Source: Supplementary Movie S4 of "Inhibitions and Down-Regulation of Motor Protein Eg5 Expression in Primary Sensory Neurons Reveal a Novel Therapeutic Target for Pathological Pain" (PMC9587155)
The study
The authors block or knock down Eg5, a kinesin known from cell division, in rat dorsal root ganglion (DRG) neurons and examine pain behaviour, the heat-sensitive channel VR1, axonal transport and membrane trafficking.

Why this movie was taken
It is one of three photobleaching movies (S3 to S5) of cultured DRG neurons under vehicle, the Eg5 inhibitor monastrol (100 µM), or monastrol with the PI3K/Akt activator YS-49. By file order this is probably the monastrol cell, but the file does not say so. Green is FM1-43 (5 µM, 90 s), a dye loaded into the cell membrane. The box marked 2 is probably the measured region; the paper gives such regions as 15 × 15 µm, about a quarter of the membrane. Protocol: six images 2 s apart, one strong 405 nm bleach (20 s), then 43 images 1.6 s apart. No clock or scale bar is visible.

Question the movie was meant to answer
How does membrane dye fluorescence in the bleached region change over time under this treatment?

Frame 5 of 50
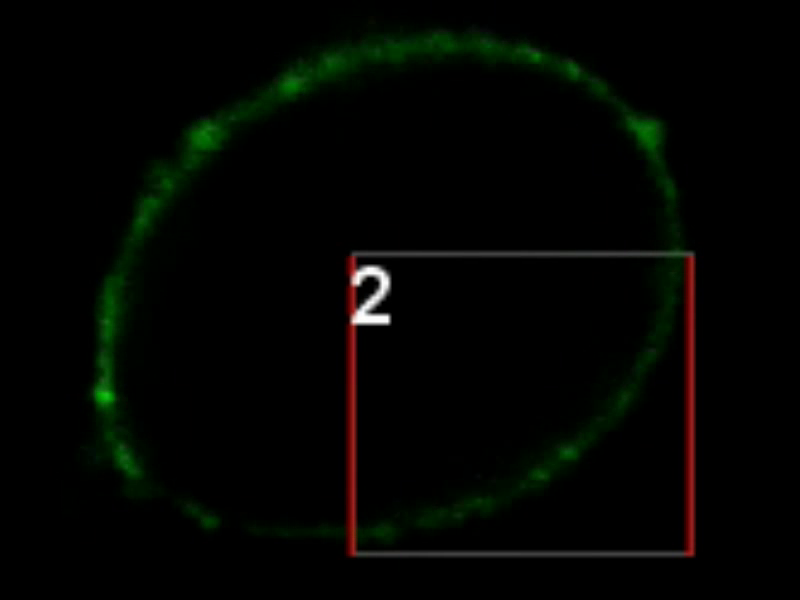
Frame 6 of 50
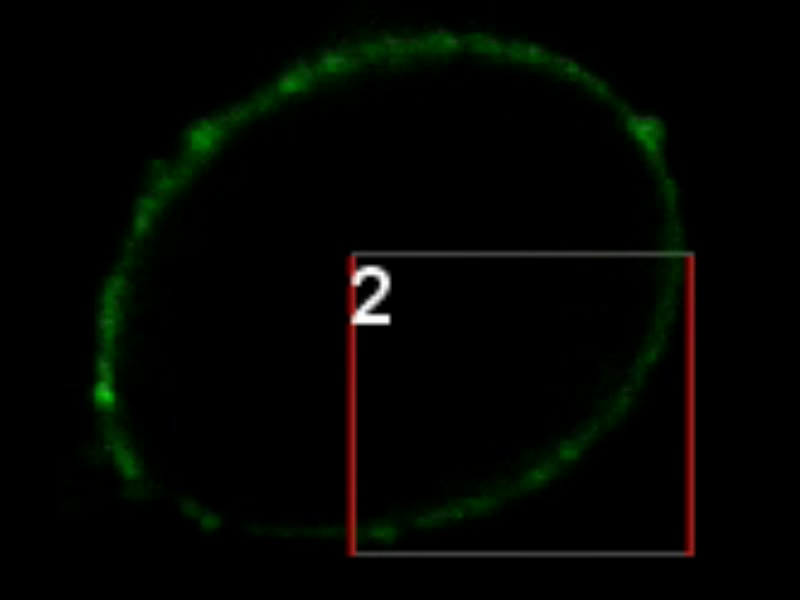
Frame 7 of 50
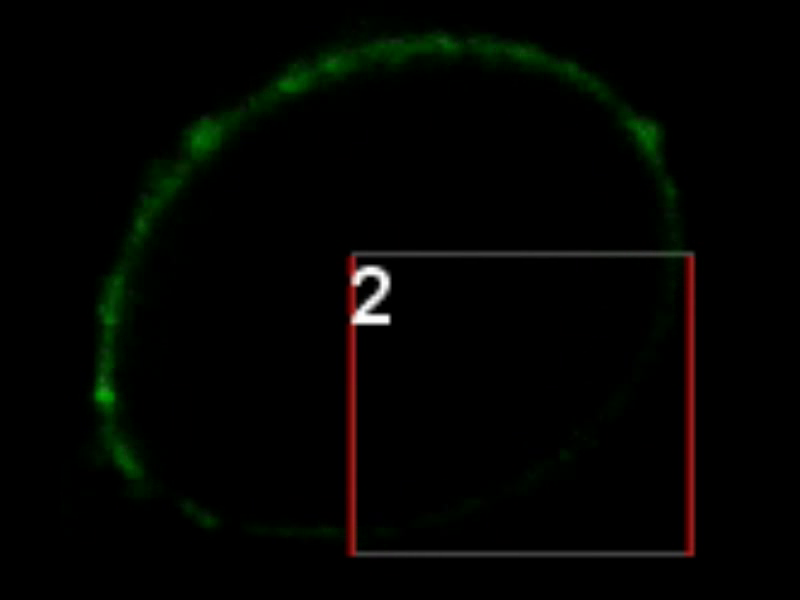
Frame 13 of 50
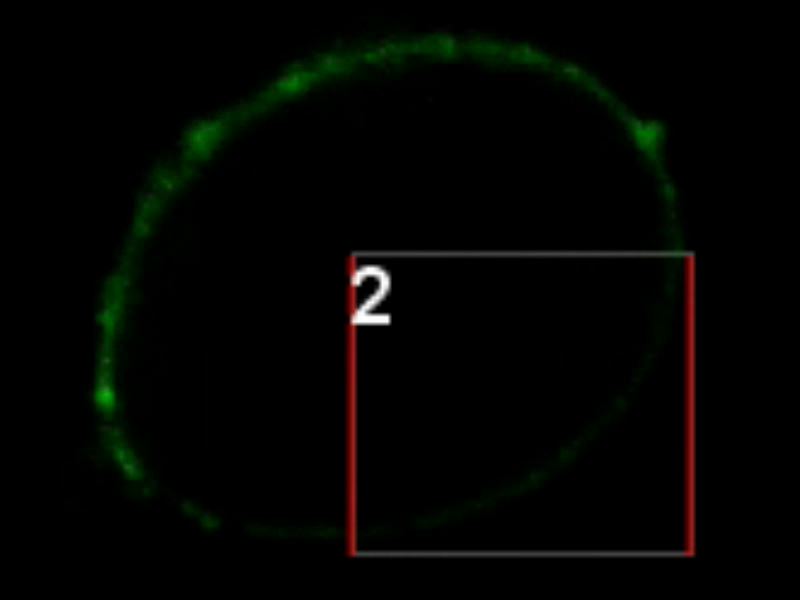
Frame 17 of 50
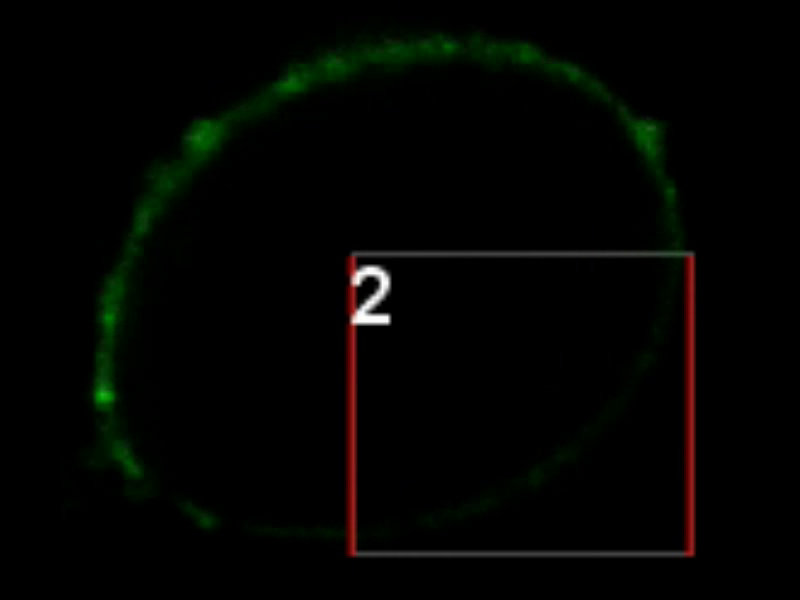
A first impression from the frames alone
Early FM1-43 return is fast, arc-wide and not led from the edges. Seen: the boxed rim rises from about 14% to about 23% of baseline between frames 7 and 13, then nearly stalls. The gain is greatest in mid-arc and absent beside the lower edge, and no front advances from either end. Known: lateral diffusion should refill the edges first, and dyes can leave reversible dark states after bleaching. Inference: much of the fast phase may be dye photophysics, with delivery of stained vesicles at many sites as the alternative. If so, total recovery would be a poor measure of Eg5-dependent trafficking. Faint signal is clipped by the display, so the percentages are approximate.

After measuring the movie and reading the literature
Bleached dye returns along the whole patch
After a patch of a sensory nerve cell's dye-stained edge was bleached, a small part of the glow returned within about ten seconds along the whole patch with no sign of spreading in from its borders; what brings it back is untested.

The cause is not tested here: nothing in these files separates dye photochemistry from exchange with dye in the bath. What can be settled is where and when the glow returns.

A bleached membrane patch normally refills from its borders. I straightened this neuron's rim and followed dye along it. The boxed arc falls to 0.136 of baseline, reaches 0.222 by frame 13 and about 0.25 at the end, as the first reader wrote. The near-stall is partly fading of the whole rim: relative to unbleached rim the time constant is 19 s instead of 10 s, and recovery creeps on.

Gain is arc-wide in 3 of 3 cells: 23 of 26 bins here, 22 of 22 in vehicle, 21 of 21 in monastrol+YS-49. Only this cell gains more in the middle (0.092) than near the borders (0.033); the other two do not. Diffusion alone predicts none of the early mid-arc gain, and the fit worsens from D of 0.01 um2/s with edge sharpness left free. Synthetic diffusion of 0.1 was detected in this movie. The limit holds for this cell alone: vehicle tolerates about 0.1, and the control failed in YS-49. Against my reading, just outside the upper border the rim lost extra dye (0.96 to 0.70), and just inside it less was bleached, so stray light or slight mixing occurred there.

The arc holds 5-9 grey levels. Assumed offsets and gammas change the percentages greatly but not the rise in monastrol and vehicle; the YS-49 rise vanishes under one gamma.

Gain follows the pre-bleach pattern (r = 0.50, 0.87, 0.52), but that pattern already marks the residual, so this is weak support for re-lighting in place. Reversible dark states (about 40%) fit a fast, partial, local return; GFP in wholly bleached nuclei regains 6.5-16%, though TMR hardly any (PMC4169462). Vehicle's rise to about 0.5 is large for this. Bath exchange (about 33%), which the first reader omitted, fits nearly as well; partial recovery and dye loss elsewhere speak against it. Vesicle delivery (about 10%) is not excluded, since the interior is clipped to black.

Fig. 7D already plots the fast-then-slow curve for ten cells per group, and Fig. 7C shows these cells. The paper does not report the pattern along the arc, and reads recovery as membrane fluidity; lack of a front argues against that in this one cell. Bleach depth follows the same order as recovery across the three cells, a warning rather than a result. Whole-soma, fixed and washed-cell bleaches are the missing tests.

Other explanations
1. Exchange with residual bath dye, about 33%. For: arc-wide, proportional to stain, no front; no wash in the Methods passage read; FM dyes partition reversibly (established knowledge). Against: recovery is partial; unbleached rim loses dye, even 11-17 um away across the bleach gap (0.96-0.99 to 0.86-0.87), unless stray 405 nm light did that. The movies cannot separate this from dark states.
2. Display, codec or focus distortion as main cause, about 10%. For: few grey levels; YS-49 rise fails one gamma. Against: monastrol and vehicle rises survive all offsets and gammas tried; unbleached rim does not rise.
3. Fusion of stained vesicles at many sites, about 10%. For: the paper's trafficking view; less gain in treated cells. Against: about 5-14% of baseline signal must arrive in about 10 s. The dark interior is no evidence: it is clipped to zero.
4. In-plane diffusion as main source in this cell, about 7%. For: extra loss outside, and higher residual inside, the upper border; vehicle allows slow diffusion. Against: checks.

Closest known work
PMC4169462 (opened), Morisaki and McNally 2014: nearest. Same: a false fast FRAP component from reversible dark states, shown by bleaching a whole compartment. Differs: GFP-histone in nuclei; TMR hardly shows it; no FM1-43 or membrane. Left as new: the arc-wide, front-free FM1-43 pattern on 3 DRG cells, not its cause.
PMC10221041 (opened by keyword): plasma-membrane FRAP review; no match for FM1-43 or photoswitching.
PMC1779769 (opened by keyword): FM1-43 in rat DRG neurons; channel permeation, no FRAP in passages read.
PMC11098875 (abstract only): lipid-dye FRAP as a fluidity measure in red cells.
The searches gave no FM1-43 counterpart; they cover open titles and abstracts only.

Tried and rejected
- First model fit failed on a mask error, redone.
- Diffusion control: worked in monastrol and vehicle; failed in YS-49 (true D 0.1 returned as 0.001), so no limit there.
- Vehicle D scan nearly flat (wrms 0.1651 to 0.1683 up to D 0.1), so slow diffusion stays open.
- Hard clipping as cause rejected; offset and gamma change the size, not the presence, in 2 of 3 cells.
- Mid-arc maximum: kept for this cell, rejected as general.
- Interior vesicle signal: clipped, uninformative.
- Treatment or bleach-depth effect: not testable with one cell each.

